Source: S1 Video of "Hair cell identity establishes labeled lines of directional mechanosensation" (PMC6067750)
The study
The authors ask how sensory axons choose which hair cells to synapse with in neuromasts, the small mechanosensory organs of the larval zebrafish lateral line. Each neuromast holds hair cells of two opposite orientations. One earlier model proposed that short basal projections, made by immature hair cells, guide the axons.

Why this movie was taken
It is part of the live imaging used to test that model during normal development, in an anaesthetised larva with no injury. Hair cells are green (EGFP; the figure legend gives a membrane GFP line, the main text an actin-EGFP line, so which one is unsure). Orange/yellow is Ribeye fused to Kusabira, a presynaptic active-zone protein in hair cells. Red is mCherry in a single lateralis afferent neuron, labelled mosaically. One merged panel, spinning-disc microscope, 63x water objective, 28.5 °C. Frame interval, total duration and scale are not stated for the video.

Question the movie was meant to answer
How do the axon and the developing hair cells contact each other over time, where is Ribeye, and which contacts last?

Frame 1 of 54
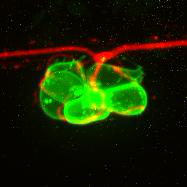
A lateral line neuromast turns water movement into nerve signals. Its hair cells bend apical bundles toward the outside, and their bases release glutamate onto afferent axons at ribbon synapses, where Ribeye scaffolds the vesicle-loaded ribbon. Hair cells arise as sibling pairs of opposite orientation, and from other work each afferent neuron synapses mostly with one orientation (PMC2637426). In the projection model, young cells extend basal projections, matching terminals grow along them, and the projections then retract (PMC4441055), so the order of events is the test.

This organ is already innervated. The mCherry-labelled axon runs along the lateral line nerve, thickens at a branch point and sends in a stout branch, from which finer neurites follow the hair-cell borders. At least five hair-cell outlines are visible, with EGFP most intense where the apices converge. The lower and right cells are bright and probably mature. The outlines on the nerve side and at the left are fainter, two of them overlapping at the left, and bear a fringed end and a short filament, so they are probably younger.

Small puncta along the borders may be Ribeye, but EGFP–mCherry overlap gives a similar signal. Orientation is not readable, and one frame cannot show which contacts are stable.

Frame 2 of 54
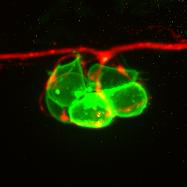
The axon holds on to its main route into the neuromast while remodelling its finer endings. The thick branch point and the stem entering between the hair cells persist, as do the arbor's territories around the rosette. Within these, thin neurites along the left and lower cell borders now end or swell into compact, mCherry-rich knobs, probably varicosities forming where an ending pauses against a hair cell. The neurite beside the nerve-facing left cell has faded, so that contact may have been withdrawn.

The faint left pair is active too. One cell, which already carried a short filament, draws its nerve-side edge into a sharp corner that reaches almost to the axon, perhaps an actin-driven basal projection. The second faint outline overlaps it and bulges out beyond its far side, toward the lower cell. The fringed cell nearest the nerve still has a ragged end, so projections are not confined to one cell. Touching in projection does not prove contact, and a focus or tilt shift could account for part of these changes.

A bright spot inside the lower cell could be Ribeye, but no synapse can be assigned to it yet.

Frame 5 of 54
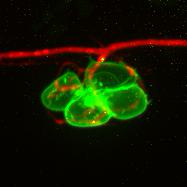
The faint hair cells rearrange while the bright lower and right cells hold their places. The second faint body beside the left cell slides past it on the nerve side, fills the gap toward the upper cell and ends overlapping that cell, where its edge shows as an inner arc. In other neuromasts, new sibling hair cells rock and often swap places soon after division (PMC7806267). This could be such a move, though cell loss or a shift in depth is also possible and siblings cannot be identified here.

Meanwhile the left cell withdraws its projection. It narrowed to a spike whose tip met an mCherry-labelled ending near the nerve, then was lost. The neurite loop beside it persists more faintly, and a stouter neurite now lies across the cell body. The scaffold model also expects projections to retract after the axon arrives, so this order alone does not decide against it. Another brief spike came and went on the right cell.

In the lower cell, compact puncta persist toward its outer, probably basal, side beside axon branches, which strengthens the Ribeye reading, though overlap cannot prove apposition. The similar spot on the axon stem lies outside any obvious hair-cell base.

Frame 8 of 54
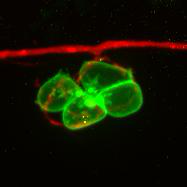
The rearrangement finishes, leaving four hair-cell bodies: the inner arc on the upper cell shrinks toward the rosette centre and disappears, so the fifth body has moved out of sight or been lost. The left and upper cells each now show a small, separate apical EGFP spot, against one broad bright mass for the lower and right cells. Small apices are typical of younger hair cells (PMC4441055), so these two are probably the immature ones.

The upper cell makes a basal projection right beside the incoming axon. It lengthens into a thin, hooked process near the branch point, then disappears, yet mCherry-labelled neurite still hugs that border. The left cell puts out a short spike on its outer side, away from the nerve, which shrinks to a stub. Such variously directed projections fit actin-driven probing; their brevity alone does not rule out a transient guiding role.

The axon explores too. On the right cell, which shows no clear Ribeye, a neurite lengthens into an arc, shifts outward, then nearly vanishes. A fine process beyond the left cell comes and goes. In the lower cell, the Ribeye-like puncta persist on the outer side with neurite along the adjoining border. General mCherry dimming may exaggerate the losses.

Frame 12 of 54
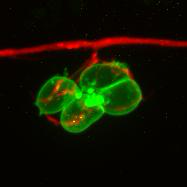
The axon strengthens contacts it already has, while hair-cell projections keep changing shape. On the left cell, the neurite across the body persists, becomes more distinct and ends up forked. This cell raises a thin spike toward the nerve late in the interval and sharpens its outer corner, but the neurite was there before either, so these projections did not recruit it.

The upper cell shows sustained activity: its far end carries a ragged fringe throughout, probably actin-rich protrusions, and neurite becomes clearer beside it. This could be attraction or simply two active surfaces meeting, and no clear Ribeye sits there.

The lower cell keeps its Ribeye-like puncta, though their number and spacing vary, and a neurite swelling gathers around them before spreading out. This remains the best synaptic candidate. The spot on the axon stem fades, weakening any synaptic reading.

The right cell's neurite, which I described as nearly vanishing, returns along its outer and lower borders without clear Ribeye, so that loss was probably partly focus or dimming.

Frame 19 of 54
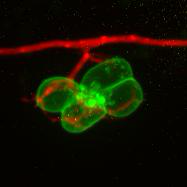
The axon consolidates its route into the organ while both projecting hair cells quieten. The loose strands below the branch point give way to one stout stem reaching the left cell's inner, nerve-facing side, probably by bundling or by loss of weaker strands. The left cell's spike first widens into a tuft, then collapses. A corner then rises and meets an mCherry-labelled neurite, but it is also lost. The cell rounds up, yet the neurite across it persists and spreads into an arc, so axon contact again outlasts the projection.

The upper cell loses its ragged fringe, and neurite at its far end fades, while a side branch toward its nerve-facing border remains. Fine processes still probe beyond the rosette, one below the lower cell only briefly.

The right cell keeps its curved neurite without clear Ribeye. The lower cell keeps its neurite, but its puncta shift and dim; similar pixel-sized noise elsewhere makes individual Ribeye calls less secure than I implied. The apical signal also fragments abruptly, so tilt or refocusing may contribute.

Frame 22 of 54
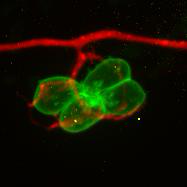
The axon adds a second neurite to the right cell. One ending first appears beneath that cell, tipped by a small knob, then curves up until it follows the lower and outer border. The older strand across the cell body is visible at the same time and fades, so these are probably two neurites, one exploring and adhering as the other weakens or leaves focus; the apical signal also changes form.

On the left cell, the neurite arc precedes a new outer corner, and an mCherry-rich swelling then sits inside that corner. The projection therefore did not recruit the axon to the cell, though it may locally reshape contact. The side branch near the upper cell frays into short twigs as a small tuft on that cell comes and goes.

In the lower cell, a bright punctum persists beside neurite, restoring some confidence in Ribeye there. A punctum now also recurs at the upper cell's far end near faint neurite, so that cell may have Ribeye after all. A lone bright spot outside the cells shows how noise can mimic it.

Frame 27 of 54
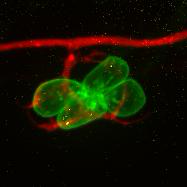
The upper cell now looks like a real presynaptic candidate: one punctum stays at its far, probably basal, end throughout and sharpens, so Ribeye is more likely than noise. The nearby side branch straightens into a thin process that reaches this cell's border, although the cell shows no lasting projection toward it, then frays and dims. The punctum outlasts this visit; only faint neurite lies near it, so Ribeye can probably persist without a robust contact from this axon. In larvae lacking lateral line neurons, mature hair cells still contain ribbons (PMC4441055).

On the left cell, the outer corner smooths away while an mCherry-rich swelling gathers against the outer border, again outlasting the projection. The entry stem itself shifts along the organ, away from the upper and right cells. The lower cell keeps its outer puncta beside neurite, and the ending beyond it reaches out, then becomes shorter and stouter.

On the right cell, the outer neurite peels off the border and fades, while the strand across the cell persists and strengthens. The two clearly separate, and the outer adhesion was temporary.

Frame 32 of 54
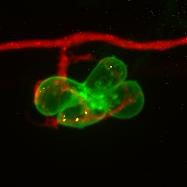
The lower hair cell now gives the strongest evidence of lasting presynaptic sites: its scattered puncta resolve into two or three bright, compact spots beside the persistent neurite, even as pixel noise elsewhere falls. That restores confidence in Ribeye there, though clearer imaging may explain the brightening better than ribbon growth. The ending beyond this cell extends, then shortens into a compact knob, probably by retraction.

On the right cell, the strand across the body forks and swings toward the outer side as a shallow corner forms there. The corner then smooths away while the strand becomes a single, knob-tipped neurite. The outer neurite disappears, so one ending is pruned as another persists, still without clear Ribeye.

The upper cell keeps its punctum, and a short neurite segment becomes visible close by. The side branch narrows and stops short of the border, so it is not visibly the source. On the left cell, the outer swelling thins, then reforms higher along the border without any obvious projection.

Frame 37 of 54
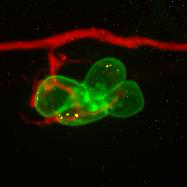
The upper cell's basal end is probably gaining or rearranging presynaptic sites while the axon makes only slender contact with it. Its single punctum gives way to a cluster of two or three, best separated at the end; new Ribeye assemblies or splitting are possible, though tilt could also separate stacked spots. Meanwhile the side branch thins from a blunt stub into a fine process that again reaches this cell's border, with no sustained hair-cell projection leading it. The entry stem moves away from this cell over the same interval, so part of that thinning and lengthening may be passive stretch of a held tip rather than growth. A faint neurite crosses the cell briefly, then fades.

On the right cell, the knob-tipped strand withdraws toward the rosette centre. An outer corner sharpens as this happens and does not hold the axon, so this persistent-looking contact was also provisional.

The lower cell keeps its three or so bright puncta beside neurite, although their arrangement flattens into a row. The ending beyond it regrows from a knob into a curved process. On the left cell, the neurite arc strengthens, and small puncta along the outer border, beside the swelling, may be Ribeye.

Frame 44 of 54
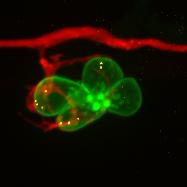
The axon now builds a sustained approach to the upper cell, which already carried Ribeye and shows no projection leading it. The side branch lengthens past its earlier stopping point, runs along that cell's outer, nerve-facing border and thickens, while a twig at its base keeps changing shape. Two puncta persist at that end and line up close to the neurite; the earlier possible third did not last, so I overread presynaptic gain there. Ribeye sites might help retain the branch, but apposition is unproven.

The left cell now joins the presynaptic candidates: two or three puncta recur beside the mCherry-rich swelling, and another stays on the neurite arc, although its border remains smooth. The lower cell keeps its puncta along the neurite, while the ending beyond it reshapes. The right cell loses most of its neurite and still lacks clear Ribeye.

The apical EGFP sharpens into four compact spots of similar brightness, one per remaining hair cell. Two of these were small and set apart early on, so the young apices have probably grown and joined the group, although the intervening haze also suggests tilt or a change of focal range.

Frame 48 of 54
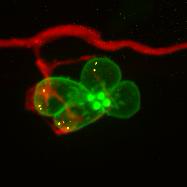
The axon trades exploration for closer contact with the three cells that carry Ribeye-like puncta. The long ending beyond the lower cell retracts in steps, and its remaining stump comes to hug that cell's outer end, next to its puncta. The loose twig at the base of the side branch is also lost, while the branch itself still reaches the upper cell; its tip shortens slightly and thickens at the border.

In the upper cell, the two puncta separate again to the spacing they had shortly before, then hold it. Such back-and-forth spacing fits small movements of Ribeye assemblies or slight cell rotation better than new sites. A neurite from the rosette centre becomes clearer, pointing toward the inner punctum, then thins. This cell may therefore be approached from two sides, again without a guiding projection.

The left cell keeps its puncta and neurite arc, although its outer swelling dims. The right cell gains neither axon nor lasting puncta. The four apical spots persist, supporting the count of four hair cells.

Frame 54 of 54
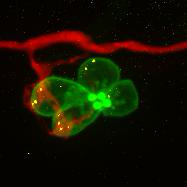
The axon concentrates on the left and lower cells and loses its hold on the upper one. Its side branch first lifts its tip off the upper cell's border, then thins into a process running between that cell and the nerve, while the neurite inside fades. I was wrong to count this as a consolidating contact. The upper cell's two puncta nevertheless persist and move closer to its outer membrane, so Ribeye did not hold this branch. They may face another afferent, which mosaic labelling would hide.

In the lower cell, the remaining outer stump shrinks as neurite spreads around the three or four puncta and a strand extends toward the rosette centre. The left cell keeps its puncta and arc, and its outer pair draws together into a brighter spot.

The right cell's sharpened corner attracts no axon. The axon thus ends with one of the two young-looking cells and one of the two mature-looking ones. If each pair are siblings of opposite orientation, orientation choice would give this result, but neither kinship nor orientation is readable. Lasting contacts coincide with Ribeye in both cells, and neither was first reached along a visible projection.

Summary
In this neuromast, hair cells carry Ribeye-based release sites near their bases, and a mobile afferent arbor settles beside some of them. Real time is not stated, so frames are the clock. In frames 1–6, five hair-cell outlines became four: a faint body slid from behind the left cell to the upper cell and disappeared from view. The left and upper cells were fainter at first, had small apices and raised short projections (frames 1–16), so they are probably younger than the lower and right cells. Between frames 12 and 19, the axon's loose strands gave way to one stout stem reaching the left cell, and projections quietened. From frame 20 the right cell's neurites came and went, and by frame 44 it had lost most of them. The upper cell held Ribeye-like puncta from about frame 20, yet the side branch approached it (frames 37–48) and withdrew by frame 54. The lower cell kept neurite throughout and usually showed puncta; the left cell's neurite arc preceded its recurring puncta (frames 37–54). By frame 54 the arbor was concentrated on these two of four hair cells.

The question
The movie answers this partly. Axon and hair cells met repeatedly, and the lasting contacts, on the lower and left cells, coincide with Ribeye-like puncta (frames 37–54). Projections came early and went while the left cell's neurite stayed (frames 2–5, 12–19). That order does not itself refute the scaffold model, which expects projections to retract once axons arrive (PMC4441055). Stronger evidence against a need for them is that later left-cell corners followed neurite already there (frames 19–22), the upper cell's side branch approached without one (frames 37–44), and right-cell corners held no axon (frames 32–37, 54). An early guiding role on the left cell, already beside neurite in frame 1, cannot be excluded. Ribeye alone did not keep this axon, because the upper cell retained puncta as the branch left. Projected overlap, noise, tilt, unseen afferents and unreadable orientation leave synapses, causality and selectivity unresolved.

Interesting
1. The entry stem stays near the rosette centre until about frame 12, then shifts toward and beyond the left cell by nearly half the rosette's width, mostly by frame 40, while the nerve beyond it bows. The cause is unknown. Tissue growth or neuromast movement could carry the axon away from the upper and right cells, and part of the side branch's lengthening (frames 32–37) may be passive stretch. Tracking skin, glia and nerve landmarks in 3D, then laser-cutting the side branch, would test this.

2. The axon keeps one young-looking cell (left) and one mature-looking cell (lower), and leaves the other of each kind. If each pair are siblings of opposite orientation, orientation choice would predict this. The upper cell's puncta may face another afferent or be unopposed; ribbons do form in larvae lacking these neurons (PMC4441055). Bundle and Emx2 labelling, with all afferents and a postsynaptic marker, would distinguish these.

3. The fifth faint body of frames 1–6 could be a nascent hair cell changing place, as siblings do (PMC7806267), or a cell being lost. A similar mobile body circles the mature rosette early in the authors' regeneration movie. Z-stacks with a nuclear and a death marker would tell. By frames 43–54 the two small apices match the other two, probably through maturation, though the haze between suggests focal shifts too.

